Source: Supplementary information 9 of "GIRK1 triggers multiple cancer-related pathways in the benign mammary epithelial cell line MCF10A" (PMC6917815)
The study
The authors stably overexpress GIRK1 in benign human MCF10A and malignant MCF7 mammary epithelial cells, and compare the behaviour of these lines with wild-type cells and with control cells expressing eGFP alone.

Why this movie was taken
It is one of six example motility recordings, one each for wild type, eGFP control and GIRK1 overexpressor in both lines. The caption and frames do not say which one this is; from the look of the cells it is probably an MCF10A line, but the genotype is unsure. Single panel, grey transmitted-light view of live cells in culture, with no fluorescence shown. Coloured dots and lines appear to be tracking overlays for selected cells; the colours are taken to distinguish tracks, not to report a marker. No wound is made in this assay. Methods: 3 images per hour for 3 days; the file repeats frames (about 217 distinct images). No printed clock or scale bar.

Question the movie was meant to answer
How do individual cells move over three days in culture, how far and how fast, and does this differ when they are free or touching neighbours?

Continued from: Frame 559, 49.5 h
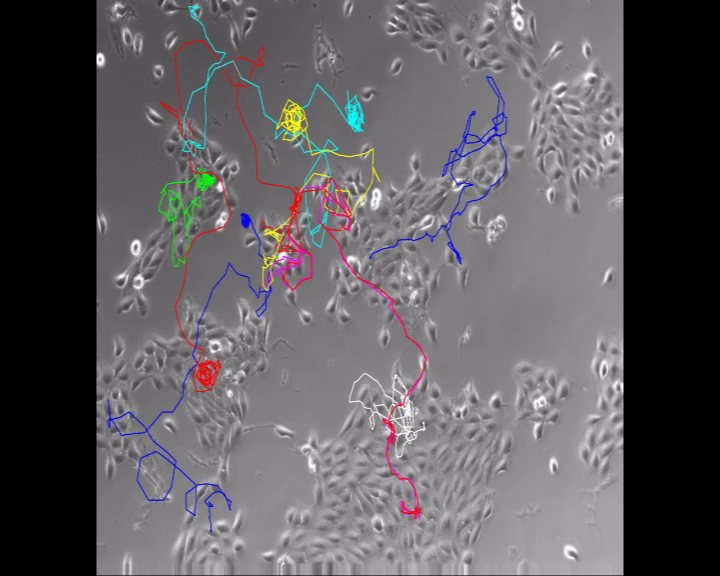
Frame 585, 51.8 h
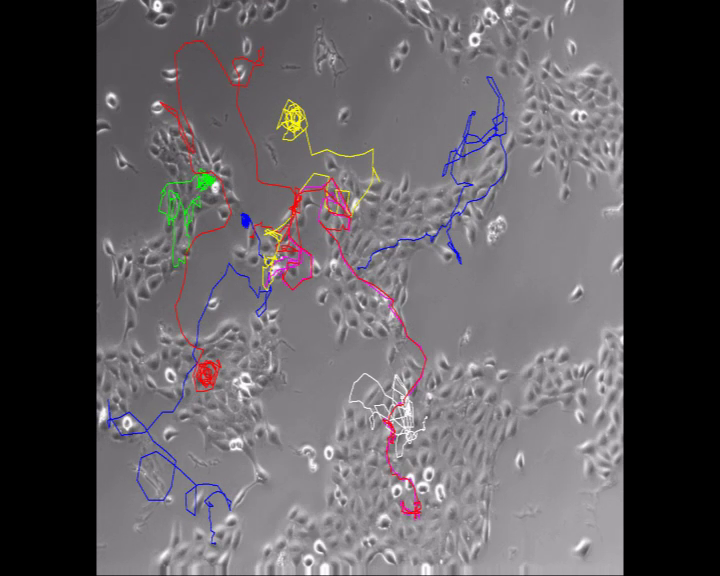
The right sheet merges with the central cluster without slowing yet. Its tracked cell still advances about half a cell length per hour, the same pace as during the sweep, although former cluster cells pack flat alongside it by 51.0 to 51.8 h. New cadherin junctions along the meeting line have therefore not braked it, probably because open ground remains beside and beyond the cluster and the joined cells can still shift into it.

Other gaps close too. The small island right of the bottom sheet flattens and joins it by 51.8 h, nearly reaching the sheet at the field edge. A narrow line of cells extends from the central cluster toward the bottom sheet along the twice-tracked cell's old route. Inside the bottom sheet that cell stays put, while several neighbours round up and brighten by 51.8 h, probably entering mitosis, so crowding has apparently not stopped proliferation.

The top-centre cell's track ends by 51.0 h at the upper edge; it probably left the field.

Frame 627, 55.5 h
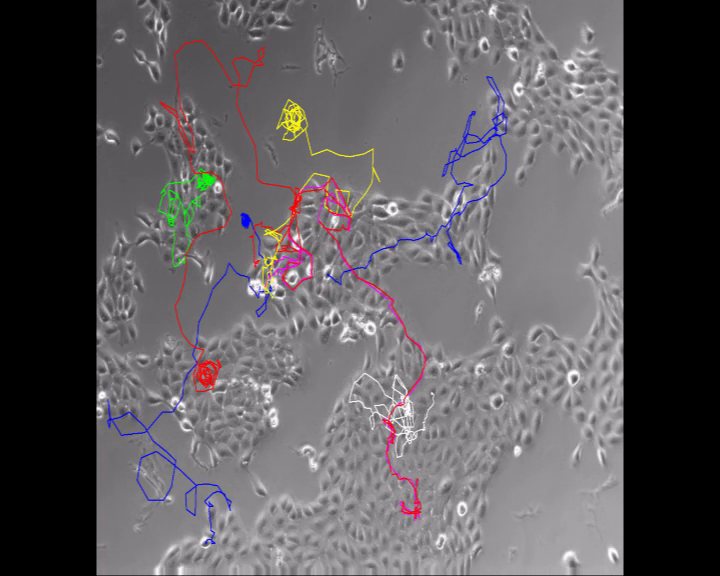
Separate epithelial sheets are joining into one network around shrinking bare gaps. Cells from the central cluster line up toward the lower-left island from 54.3 h and bridge to it by 54.9 to 55.5 h, while the thin line along the twice-tracked cell's old route becomes a broad band into the bottom sheet. Lamellipodial crawling into open space and new cadherin contacts probably close these gaps, with shared matrix again a possible guide.

The lower-left island changes from elongated strands into a compact cobblestone patch with a smoother edge. Several of its cells round up from 54.3 h, and more do so along its margin by 55.5 h, probably dividing. In the bottom sheet, the rounded cells of 51.8 h are already gone by 52.4 h; such quick recovery favours mitosis over death.

Crowding still holds the twice-tracked cell to a shift of about a cell length. The right sheet's tracked cell keeps its pace of about half a cell length per hour into the cluster, then turns upward. The long-wandering lone cell is now slow, as the bottom sheet spreads up to it.

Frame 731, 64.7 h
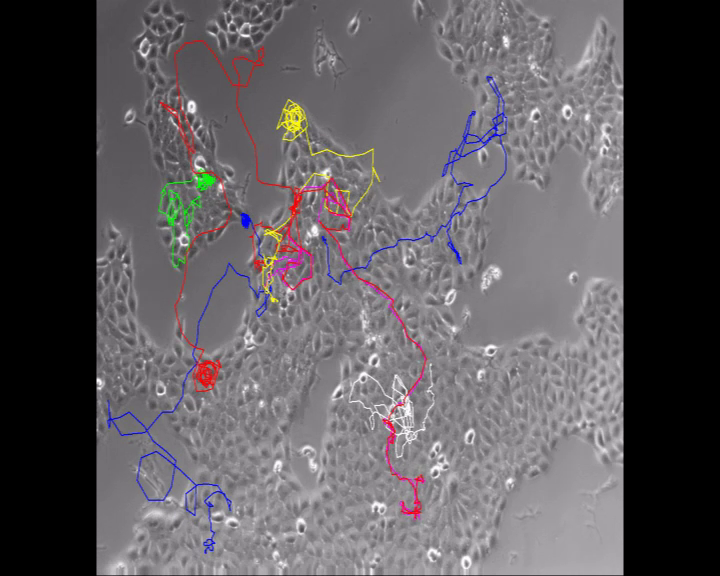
The separate sheets have fused into one continuous epithelium, and their cells slow as free edge disappears. The lower-left island and central cluster join broadly by 57.0 h, then the gap beside the bottom sheet zips shut from its upper end. By about 61.6 h the island and bottom sheet also meet below it, leaving a slit that narrows slowly and is still open at 64.7 h. Lamellipodial crawling, cadherin adhesion and proliferation probably all contribute.

The right sheet's former front cell keeps moving until about 58 h, slows, and has stopped inside the cluster by 61 h; the twice-tracked cell merely shifts back near its recent path. The bottom sheet has engulfed the long wanderer, which now makes only small coils. All fit crowding and contact inhibition.

Cells at open edges still advance. A tongue rises from the central cluster from about 60.1 h into an old coiling territory, again fitting matrix guidance. The upper-left group joins cells from the upper edge.

The granular clumps now enclosed by the epithelium, one beside the slit and one in the centre, are old residue that cells pushed there and have now overrun, not freshly dead cells. Rounded cells in the gap thus remain best explained by division.

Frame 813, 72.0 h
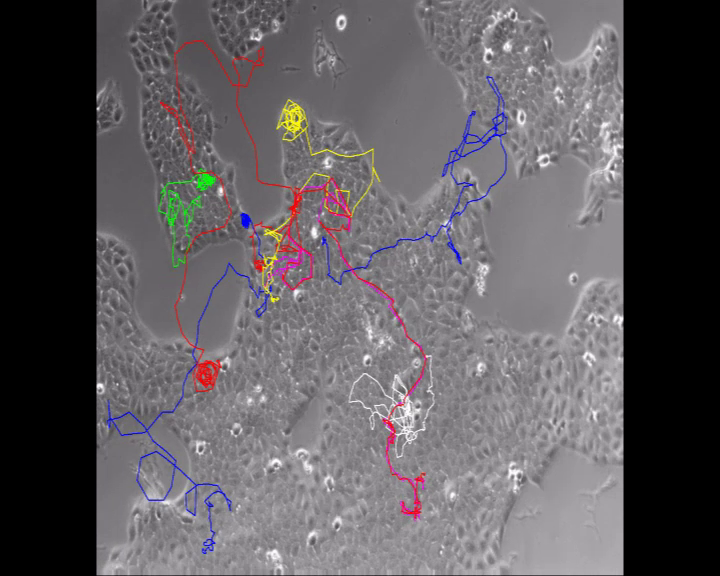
The epithelium is now packing more than migrating. Over seven hours the remaining tracks barely lengthen, and the sheets themselves go still: cells in the bottom sheet shift about a tenth of a cell length per hour at 66 h and only a few hundredths by 69 to 71 h, so the stall is in the cells, not just in the tracking. In the centre, rounded cells roughly double in number around 67 to 68 h and are back down by about 70 h, leaving smaller, tightly fitted cobblestone cells. That favours a local burst of mitosis, without a matching rise across the field, with daughters filling limited area and maturing cadherin junctions. The enclosed residue stays in place.

The slit keeps closing from its upper end, leaving a small wedge at 72.0 h, probably through edge crawling and crowding behind. The upper-left group seals to the central cluster with a smooth, curved edge, suggesting contractile tension along the margin. The tongue broadens.

Over three days, contact first often accompanied release from confined wandering, but dense contact later accompanied arrest; contact is therefore not simply a brake. With genotype unknown, one recording cannot show what GIRK1 changes.

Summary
These mammary epithelial cells, probably MCF10A, go from scattered crawlers to a gapped epithelium. Crawling presumably combines actin protrusion, integrin grip and myosin pull, while cadherin junctions link neighbours; none of these is labelled here. At 0 h most cells are isolated, thick and barely polarised. Until roughly 9 to 16 h, tracked single cells mostly retrace territories no more than one to two cell lengths across, and several divide in place. Between about 11 and 25 h many leave, often as neighbours arrive, and run many cell lengths, some of them alone. From 25 to 44 h groups form, stretch into chains, break and rejoin, so adhesion seems weak against traction, which also drags residue along. From about 45 h, cells flatten into sheets; the right sheet advances about half a cell length per hour, meets the central cluster by 49.5 h, keeps that pace to about 58 h and stops by 61 h. Sheets fuse broadly between 55 and 65 h. By 72 h cells are small, packed and nearly motionless, consistent with crowding and contact inhibition, although sizeable bare areas remain.

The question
The movie answers it partly. Free cells show two behaviours: hours of confined back-and-forth movement, seen as dense knots of track, then occasional long solo runs (23.6 to 27.3 h; 28.4 to 30.1 h), the first covering about nine cell lengths in four hours. Contact has no single effect. Early contact sometimes precedes release (17.2 to 17.9 h), but the lower-left doublet splits before the newcomer touches its tracked member (21.1 to 21.3 h). Joined sheets move at about a fifth of the solo pace (46.1 h frame) and finally stall (72.0 h frame). Local density and time change together, so contact's own effect is not isolated. Without a scale bar, distances are only cell lengths. Few cells are tracked, some leave the field, and two tracks follow one and the same cell from about 14.4 h, so they count once. With one recording of unknown genotype, it says nothing about GIRK1.

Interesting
First, cells retrace their own and others' old routes (16 to 46 h), suggesting memory in deposited matrix. MDCK and Caco2 cells do leave fibronectin and laminin footprints that steer later movement (PMC8257581). I am moderately confident: several cells reuse paths, but others ignore them, and soluble cues are possible. Stain laminin and fibronectin, remove the cells and reseed, or add flow to wash out soluble cues.

Second, the longest, fastest runs are made by cells that have just left a group. The twice-tracked cell loses its last neighbour near 23 h and then holds one direction for about four hours. Breaking contact may leave a cell polarised away from its neighbours, as in contact inhibition of locomotion, or a route laid by others may guide it. I am confident of the run, less of the cause. Label nuclei, follow many detachments, and block E-cadherin or Rac.

Third, rounded cells in the centre roughly double at about 67 to 68 h and are back down by 70 h, leaving smaller cells, so crowding may slow migration before division. I am moderately confident about division, less about a true burst, because the field as a whole shows none. Track FUCCI and a histone marker against local density, with a death dye to exclude dying cells.

